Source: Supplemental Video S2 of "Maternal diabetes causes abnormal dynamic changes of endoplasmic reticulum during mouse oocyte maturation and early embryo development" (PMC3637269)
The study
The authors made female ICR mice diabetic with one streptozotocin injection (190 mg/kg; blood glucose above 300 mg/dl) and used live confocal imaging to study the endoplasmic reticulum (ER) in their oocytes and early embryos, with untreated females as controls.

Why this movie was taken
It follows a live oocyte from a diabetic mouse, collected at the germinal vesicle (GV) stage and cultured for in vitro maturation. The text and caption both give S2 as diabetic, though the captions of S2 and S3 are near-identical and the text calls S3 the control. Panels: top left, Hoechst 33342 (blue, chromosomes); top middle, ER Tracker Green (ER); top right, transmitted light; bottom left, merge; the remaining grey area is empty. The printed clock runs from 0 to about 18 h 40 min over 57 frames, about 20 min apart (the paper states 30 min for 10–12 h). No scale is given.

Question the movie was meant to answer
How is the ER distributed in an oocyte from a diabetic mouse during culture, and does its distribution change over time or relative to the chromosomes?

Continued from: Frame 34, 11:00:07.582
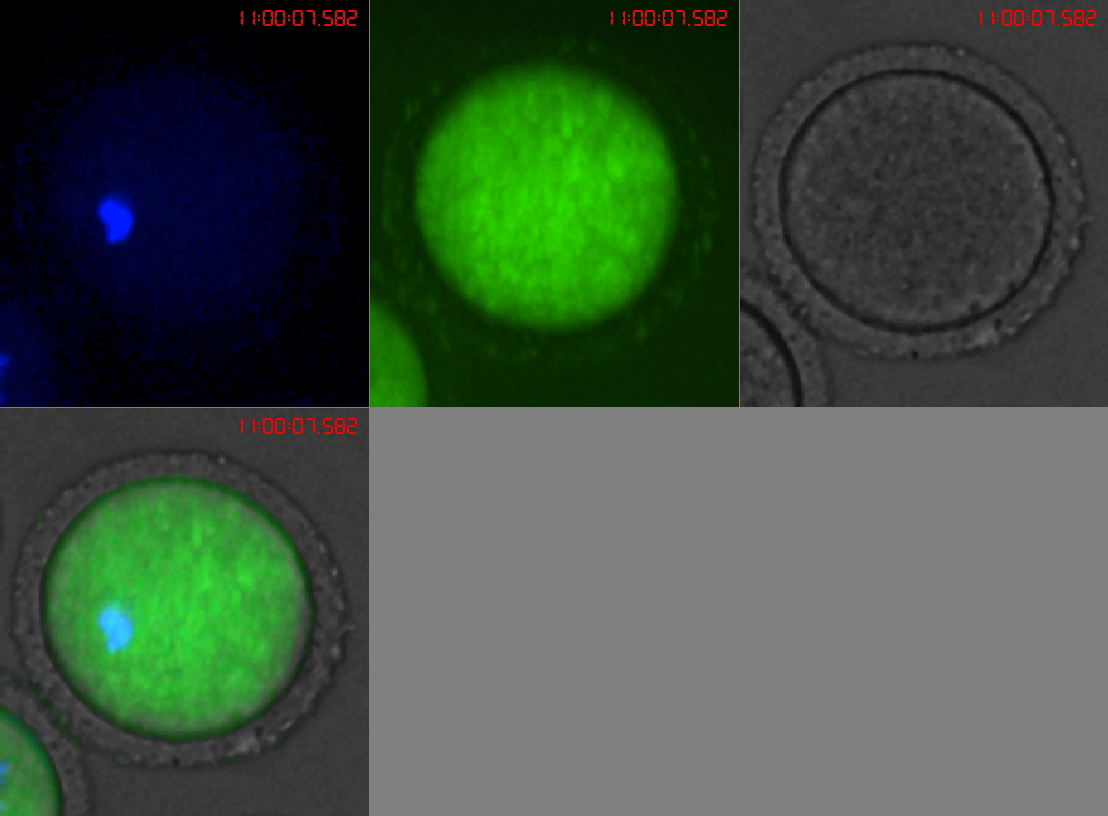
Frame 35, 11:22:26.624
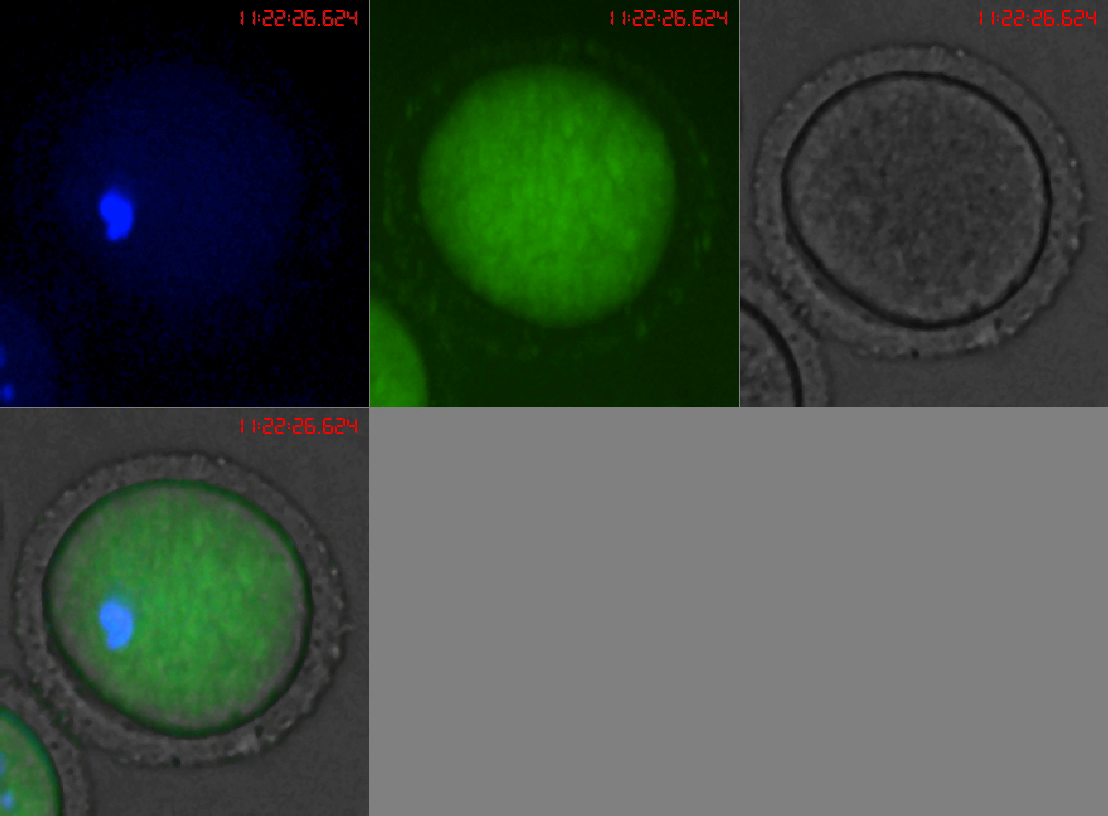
The oocyte's chromosomes remain arrested in meiosis I, but its surface and contents are changing: the cell loses its roundness and flattens mainly on the side nearest the chromosomes and the neighbouring oocyte, widening the gap to the zona there, and its ER-filled interior narrows by about 4%. Uneven actomyosin tension could cause this. In other mouse oocytes, cortical remodelling accompanies spindle positioning and polar body extrusion, but no bulge forms here. Slight shrinkage, as osmotic control or cell energy begins to fail, fits at least as well.

The Hoechst-labelled bivalents stay in one two-lobed group, with a faint haze at one end. That haze could be chromatin just outside the section; it is not clear evidence of anaphase. The nearest flattened cortex has come slightly closer to the chromosomes, more by its own inward movement than by spindle migration.

ER Tracker dims by almost a third throughout the cell while many coarse patches keep their places, so this is probably not redistribution. The neighbour dims only about half as much, and the S3 oocyte, on the same clock, hardly at all. A general change in dye or detection therefore cannot explain most of the drop; a change within this cell, or a local focus shift, is likelier. The ER still forms no chromosome-associated ring or cortical clusters.

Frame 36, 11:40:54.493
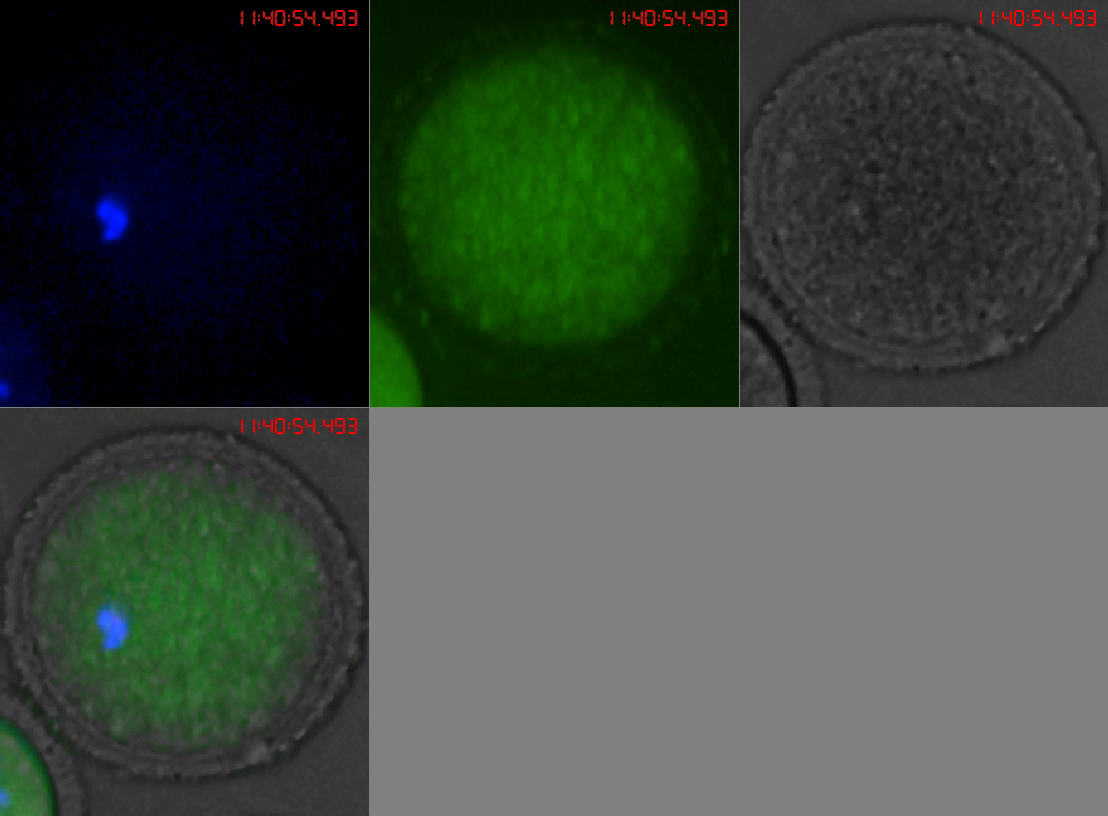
The oocyte has probably lost its plasma-membrane integrity and is dying rather than progressing to anaphase. Within about 18 minutes its cytoplasm swells to nearly fill the zona, the ER Tracker-labelled area widening by almost a fifth. The zona stretches by about a tenth, and the crisp cell edge is replaced by a coarse, granular interior. The neighbouring oocyte keeps its sharp edge and bright ER, so a focus shift alone is unlikely. When a membrane fails, water and ions enter and the cortex can no longer hold the cell's shape; the cause, whether diabetes, light, dye or culture, cannot be told here. The S3 oocyte, on the same clock, keeps a crisp edge, so the imaging schedule alone does not kill every oocyte.

ER Tracker dims further and the frozen patch pattern breaks into small new patches with a blurred border, which probably reflects swollen or fragmented ER and lost dye, not the cortical clusters of maturation. The diffuse Hoechst haze also fades, consistent with leakage. The bivalents remain one smaller, notched mass, without separation or a polar body.

The flattening and dimming at 11:22, and the ER pattern that had stopped mixing since about 10 h, may therefore have been early signs of failure rather than cortical remodelling or a stable metaphase.

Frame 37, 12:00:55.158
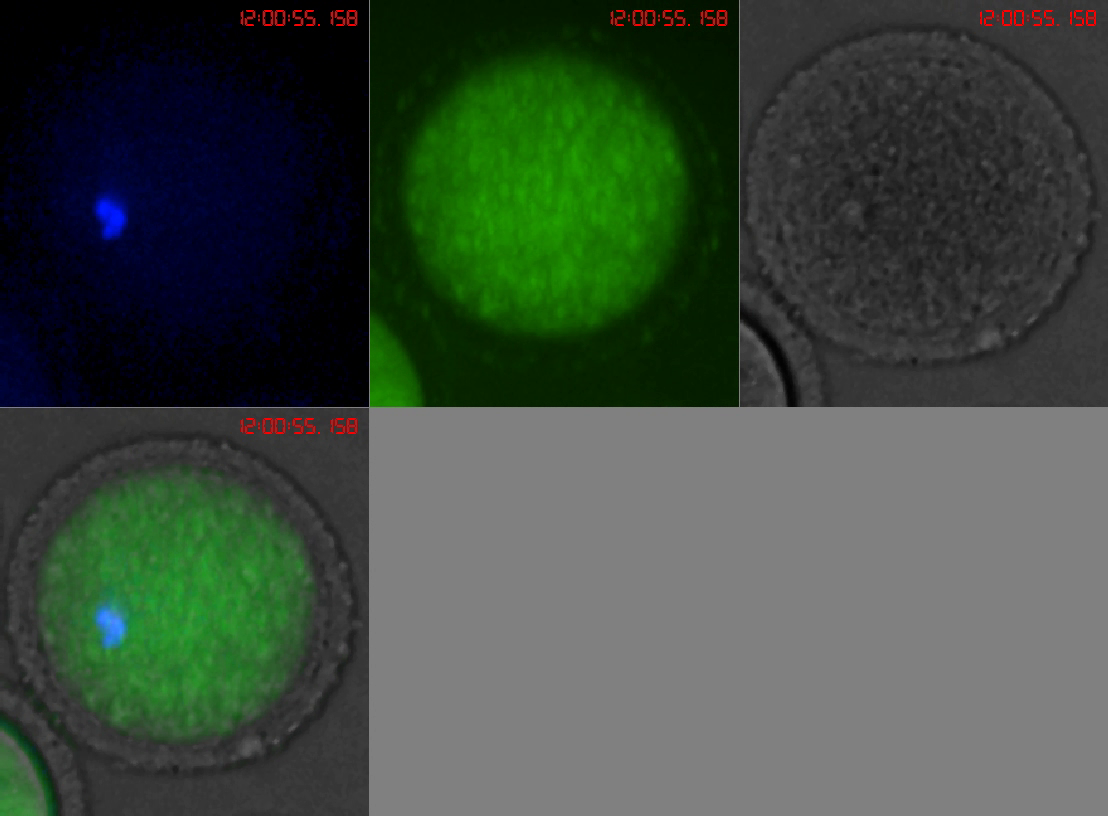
The oocyte stays in its failed-looking state and now shrinks slightly instead of recovering its shape. The ER Tracker-labelled area narrows by about 5% and the zona contracts with it. If the membrane has become leaky, solutes and water could escape as the stretched zona recoils, although a small focus change could contribute. Transmitted light still shows a granular interior without a crisp cell edge, while the neighbouring oocyte keeps its own, so the death reading holds, though no viability dye confirms it.

The ER signal brightens throughout and its border sharpens somewhat, but it forms no ring or cortical clusters. Membranes packed into less volume, or dye still in the medium binding exposed membranes, could explain this. The faint cytoplasmic Hoechst haze also returns, so the previous note's inference of dye loss and leakage from dimming was too firm.

The chromosomes remain one notched mass in nearly the same place, without anaphase or a polar body, so meiosis has probably stopped.

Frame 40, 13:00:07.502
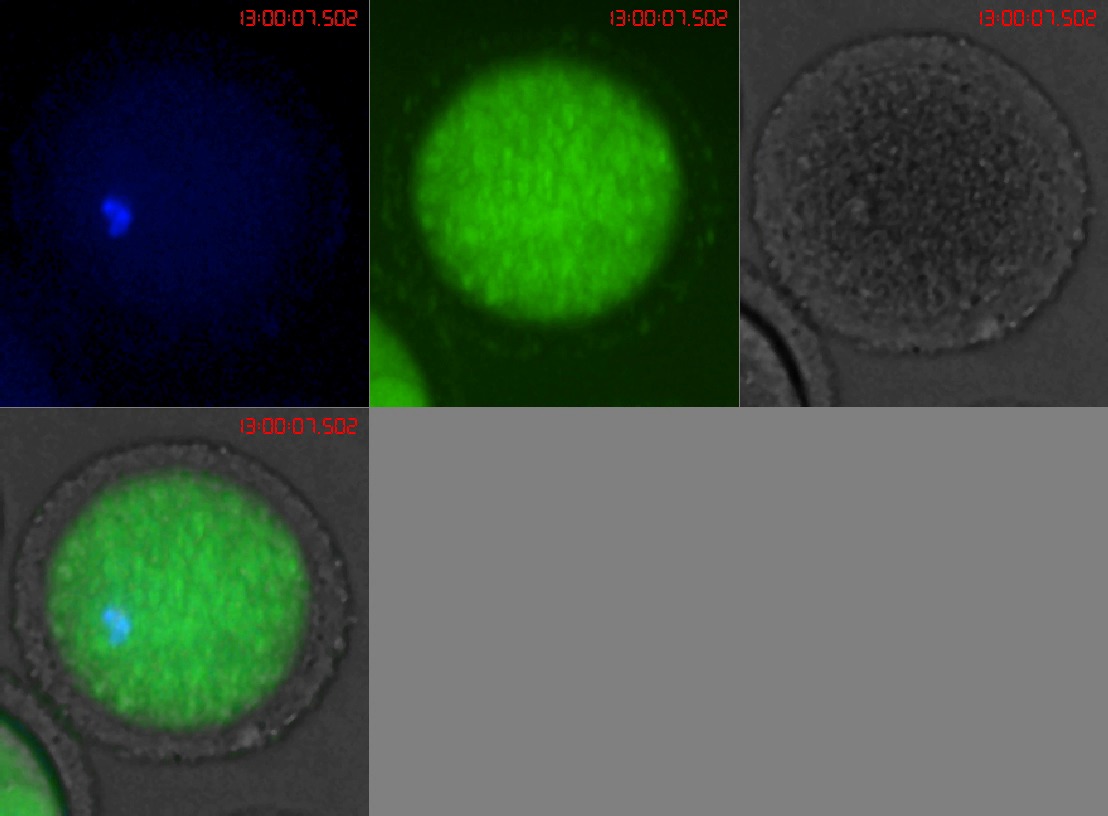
The oocyte keeps contracting within its zona, fitting slow collapse after probable membrane failure rather than recovery. The ER Tracker-labelled area narrows by another 6%, mostly by 12:40, and then nearly plateaus; the zona contracts about half as much. In transmitted light, a darker granular core draws away from a pale rim. Water and small solutes are probably leaving while the large, crowded contents condense, perhaps with some residual actomyosin pull.

The bivalents remain one notched mass, becoming steadily smaller, by about a fifth over the hour, and more hooked. They shift slightly inward in proportion to the shrinkage, so they are probably carried passively by the cytoplasm. The smaller profile could reflect chromatin compaction or tilt; there is no anaphase or polar body.

ER Tracker rises until 13:00 and stays patchy, with neither a chromosome-associated ring nor cortical clusters. Its patches now hardly move between frames. The neighbouring oocyte and, less strongly, the S3 oocyte brighten too, so dye uptake or detection probably contributes, and the previous note's packing explanation is weaker as the sole cause. The faint cytoplasmic Hoechst haze also strengthens slightly.

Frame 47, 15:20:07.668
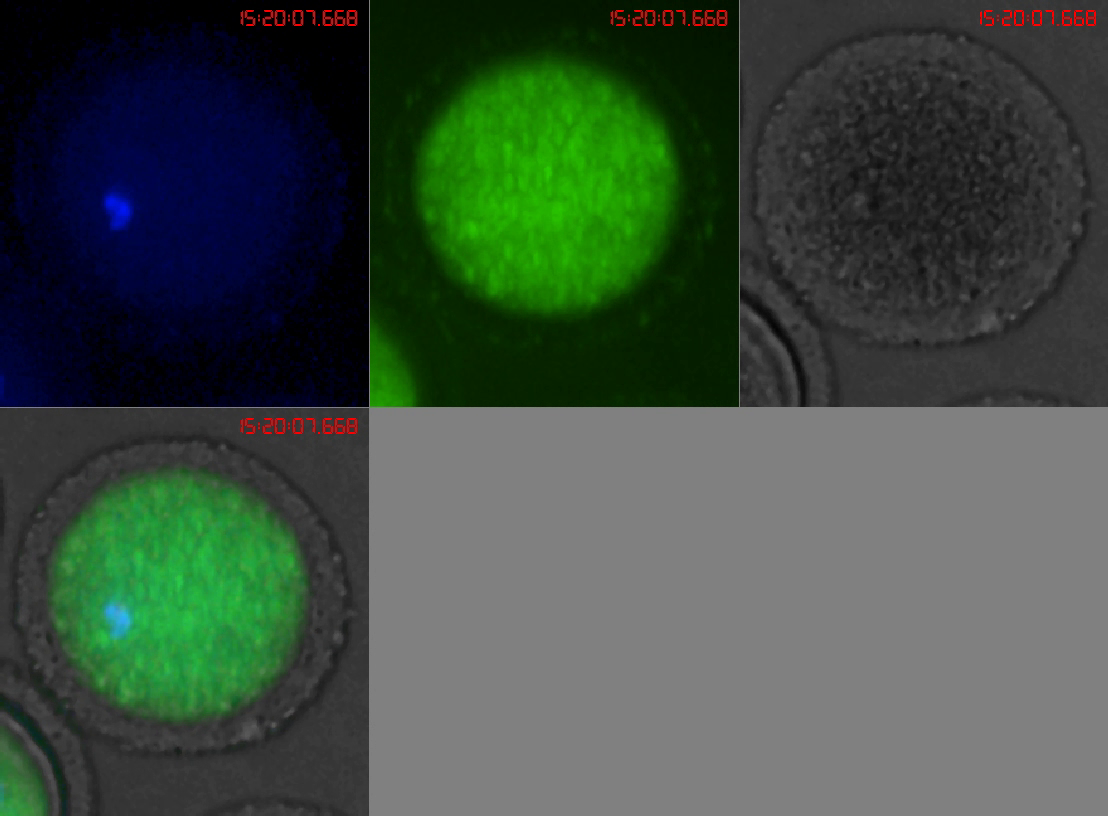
The oocyte has settled into a nearly static, collapsed state, which supports arrest after probable membrane failure. Over 2 h 20 min the ER Tracker-labelled area narrows by only about 2%, so the earlier loss of volume has almost run its course, probably because mobile water and solutes have equilibrated and mostly crowded, poorly mobile contents remain.

The ER's coarse patches keep their places (pattern correlation about 0.9 across the whole interval), suggesting little active transport or cytoplasmic flow, and no chromosome-associated ring or cortical clusters form. The chromosomes remain one hooked mass, slightly smaller, with no anaphase or polar body. Slow chromatin compaction could explain this, but tilt or focus could too. The cytoplasmic Hoechst haze rises slightly, perhaps through dye binding to cytoplasmic nucleic acids or autofluorescence.

The neighbouring oocyte, meanwhile, keeps a crisp surface at an unchanged distance from its zona, but its ER draws back from that surface from about 13 h 20 min, leaving a widening dim rim. By 15 h 20 min its ER signal has also dropped by about a sixth while the followed cell's hardly changes. Its contents may be condensing or its cortex losing ER, although a shifted optical section could also make the ER profile narrower; too little of it is visible to tell. It is therefore a weaker focus and health reference from here on.

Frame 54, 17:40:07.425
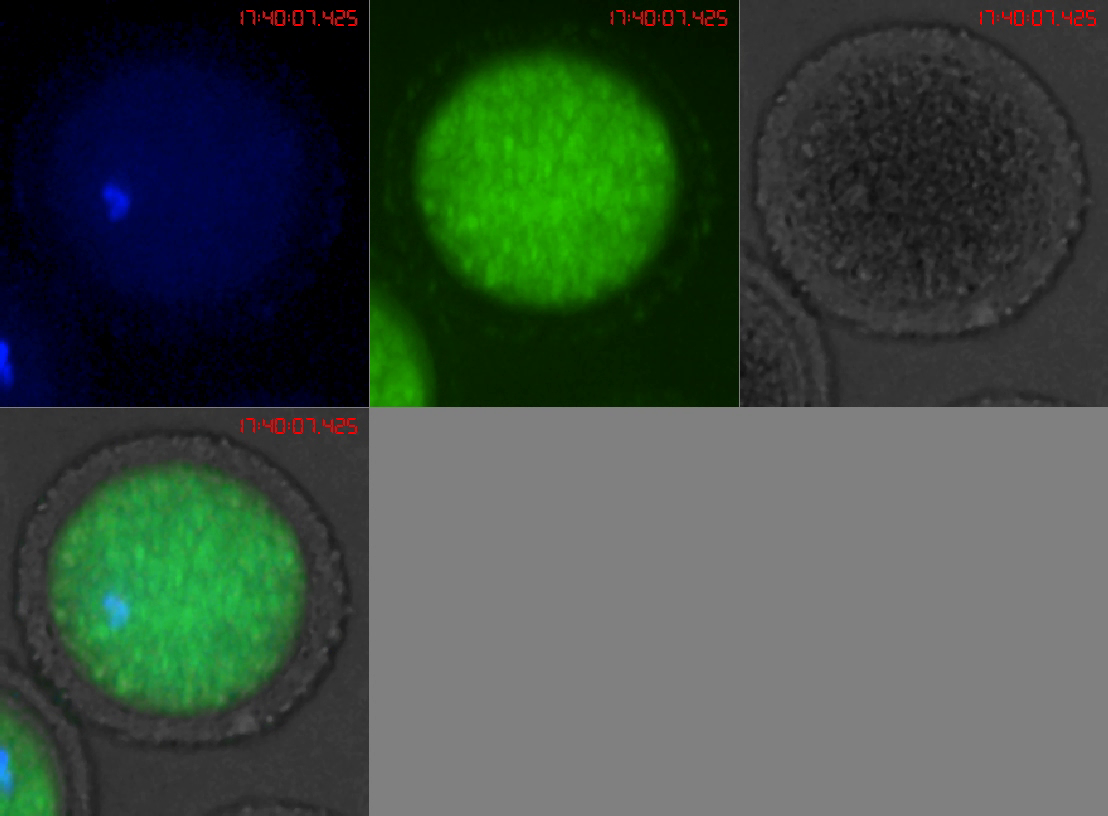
The followed oocyte remains in its static, collapsed state, while its neighbour now appears to lose membrane integrity in the same way. The neighbour's ER signal, already falling at 15:20, drops further by 15:40, while its edge is still crisp; its Hoechst-labelled chromatin, last seen at 11:40, is back in view by then. By 16:00 its edge has gone, its ER-filled area has expanded, and granular cytoplasm nearly fills the zona. The ER signal then recovers through 16:40 and 17:00. The chromatin probably returned through movement or rotation that began before the swelling.

This repeats the followed oocyte's sequence: ER withdrawal and dimming under a still-crisp edge, abrupt swelling with loss of that edge, then rebrightening. It supports failure of osmotic control, and makes the neighbour's ER withdrawal from about 13 h 20 min a likely early sign. Shared stress from light, dye or culture becomes more plausible, but a diabetic contribution cannot be excluded. The S3 oocyte, on the same clock, keeps a crisp edge and its polar body, so such stress is not lethal to every oocyte.

In the followed oocyte, the coarse ER patches, cell width and hooked chromosome mass barely change. Without chromosome-associated ER, cortical clusters, anaphase or a polar body, its late ER pattern probably reflects a dead cell rather than maturation.

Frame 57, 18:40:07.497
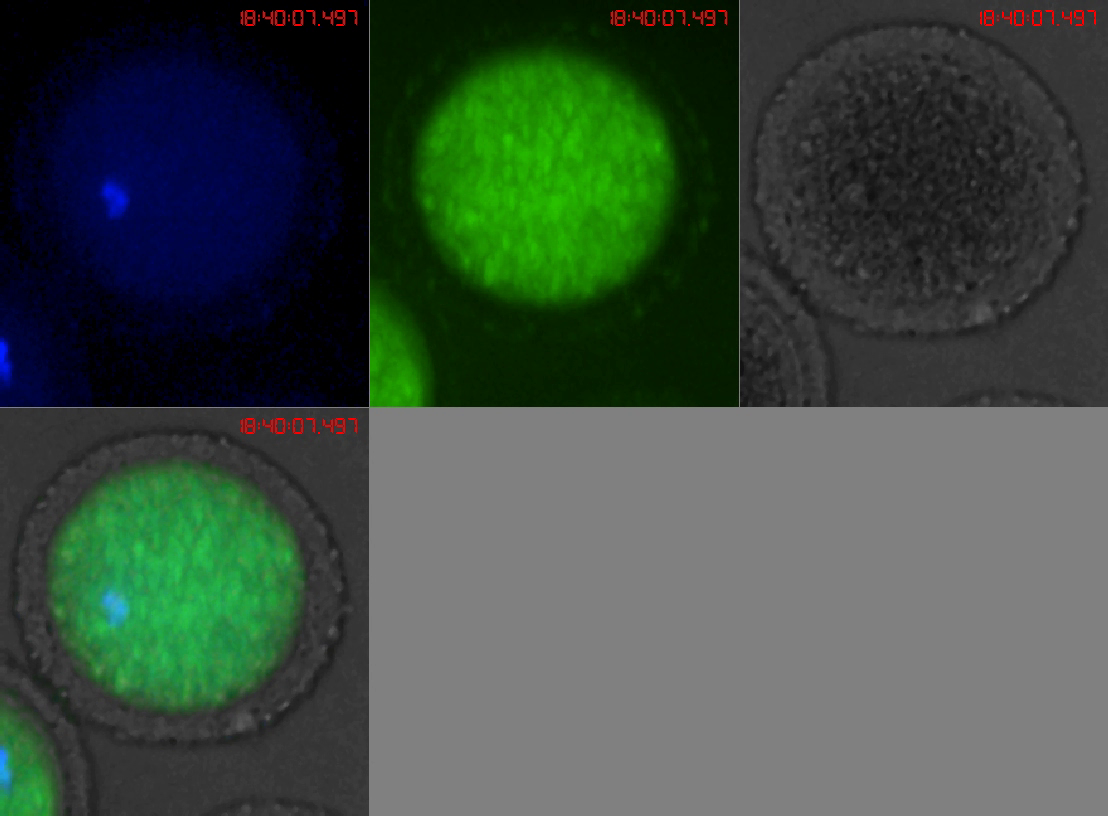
The followed oocyte stays in its static, collapsed state to the end of the movie, which is what a dead cell with no working motors or osmotic control would do. Over this last hour the same coarse ER patches and the same hooked Hoechst-labelled mass persist, and the cell's width holds. The small shift of cytoplasm and chromosomes together is passive at most. The neighbour also changes little after its swelling and rebrightening.

The question about ER distribution is therefore best answered from the first 9 h or so, before the ER pattern stopped mixing. Within 20 min ER gathered beside the chromosomes, merged into one body by about 2 h, and left the section by 6 h, leaving a fairly even network with no spindle-shaped clearing. Cortical clusters, anaphase and a polar body never appeared. The S3 oocyte, on the same clock, kept ER around an ER-poor spindle zone and extruded a polar body. That difference cannot be assigned to diabetes from one oocyte each, and the missing clusters are uninformative because this oocyte never visibly completed meiosis I; culture, light or dye stress may have killed it.

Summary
A maturing oocyte uses microtubules and motors to assemble its meiosis I spindle and position ER, which supplies calcium and membrane. This oocyte began with nearly even ER and irregular chromatin, probably around GVBD. By 20 min ER patches bordered the condensing bivalents, and by about 2 h they had merged into one body. At 4 h 41 min this body overlapped one side of a bivalent rosette. By 5 h the chromosomes had shifted so that it lay at their edge, and by 6 h it had left the section. The bivalents packed into a compact group by about 7 h 40 min, but no plate or ER-poor spindle zone was visible, and ER stayed a fairly even network. No sustained spindle migration, anaphase or polar body was visible. From about 9 h 40 min the ER pattern progressively froze. Between 11 h 22 min and 11 h 40 min the oocyte swelled, lost its crisp edge and became granular, probably because its membrane failed. It then contracted and stayed nearly static from about 13 h to 18 h 40 min.

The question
The movie answers partly. ER starts nearly even (0 h), gathers beside the chromosomes (20 min), merges into one body (about 2 h to 5 h 20 min), and then leaves a fairly even network without a chromosome-associated ring or cortical clusters (from 6 h; see 8 h 20). So ER distribution does change over time and relative to the chromosomes, although a single section cannot show whether the body dispersed or moved out of plane. The pattern is already freezing by 10 h, and frames from 11 h 40 min on probably show a dying or dead cell. Whether diabetes alters this pattern is not answered. Video S3, which the text calls the control, carries the same clock readings. There ER also gathers beside the chromosomes, but then surrounds an ER-poor spindle zone with a bar-like plate. Chromosomes have separated by 10 h 20 min, and a polar body follows. The contrast is clear, but it is one oocyte against one, the diabetic and control labels are uncertain, and this oocyte died.

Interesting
1. ER patches merge into one body, from which the bivalents move away before they pack together; no ER-bordered spindle zone follows, unlike in S3. ER may follow coalescing microtubule-organising centres, and the spindle may then fail or lie outside the section. The merger and the missing zone are fairly clear, the mechanism a guess. Z-stacks with labelled tubulin and pericentrin, plus dynein inhibition, would test it.

2. The ER pattern stops mixing from about 9 h 40 min, roughly two hours before the cell swells. Loss of ATP, actin activity or motors could explain this. The freezing is clear, the cause unknown. Faster imaging of flow with ATP and mitochondrial potential reporters would show whether energy fails first. By contrast, the cell's angular shape at 4 h 41 min and rounding by about 9 h 20 min also occur in S3, so they are probably not signs of failure.

3. In both this oocyte and its neighbour, ER withdraws from the cell edge and dims, the cell swells abruptly, and the signal then recovers: around 11 h 40 min here, around 16 h in the neighbour. Shared osmotic failure from light, dye or culture is plausible, although the S3 oocyte keeps a crisp edge to the end; membrane rupture is likely but unconfirmed. Propidium iodide, reduced light, undyed oocytes and more control females would separate the causes.

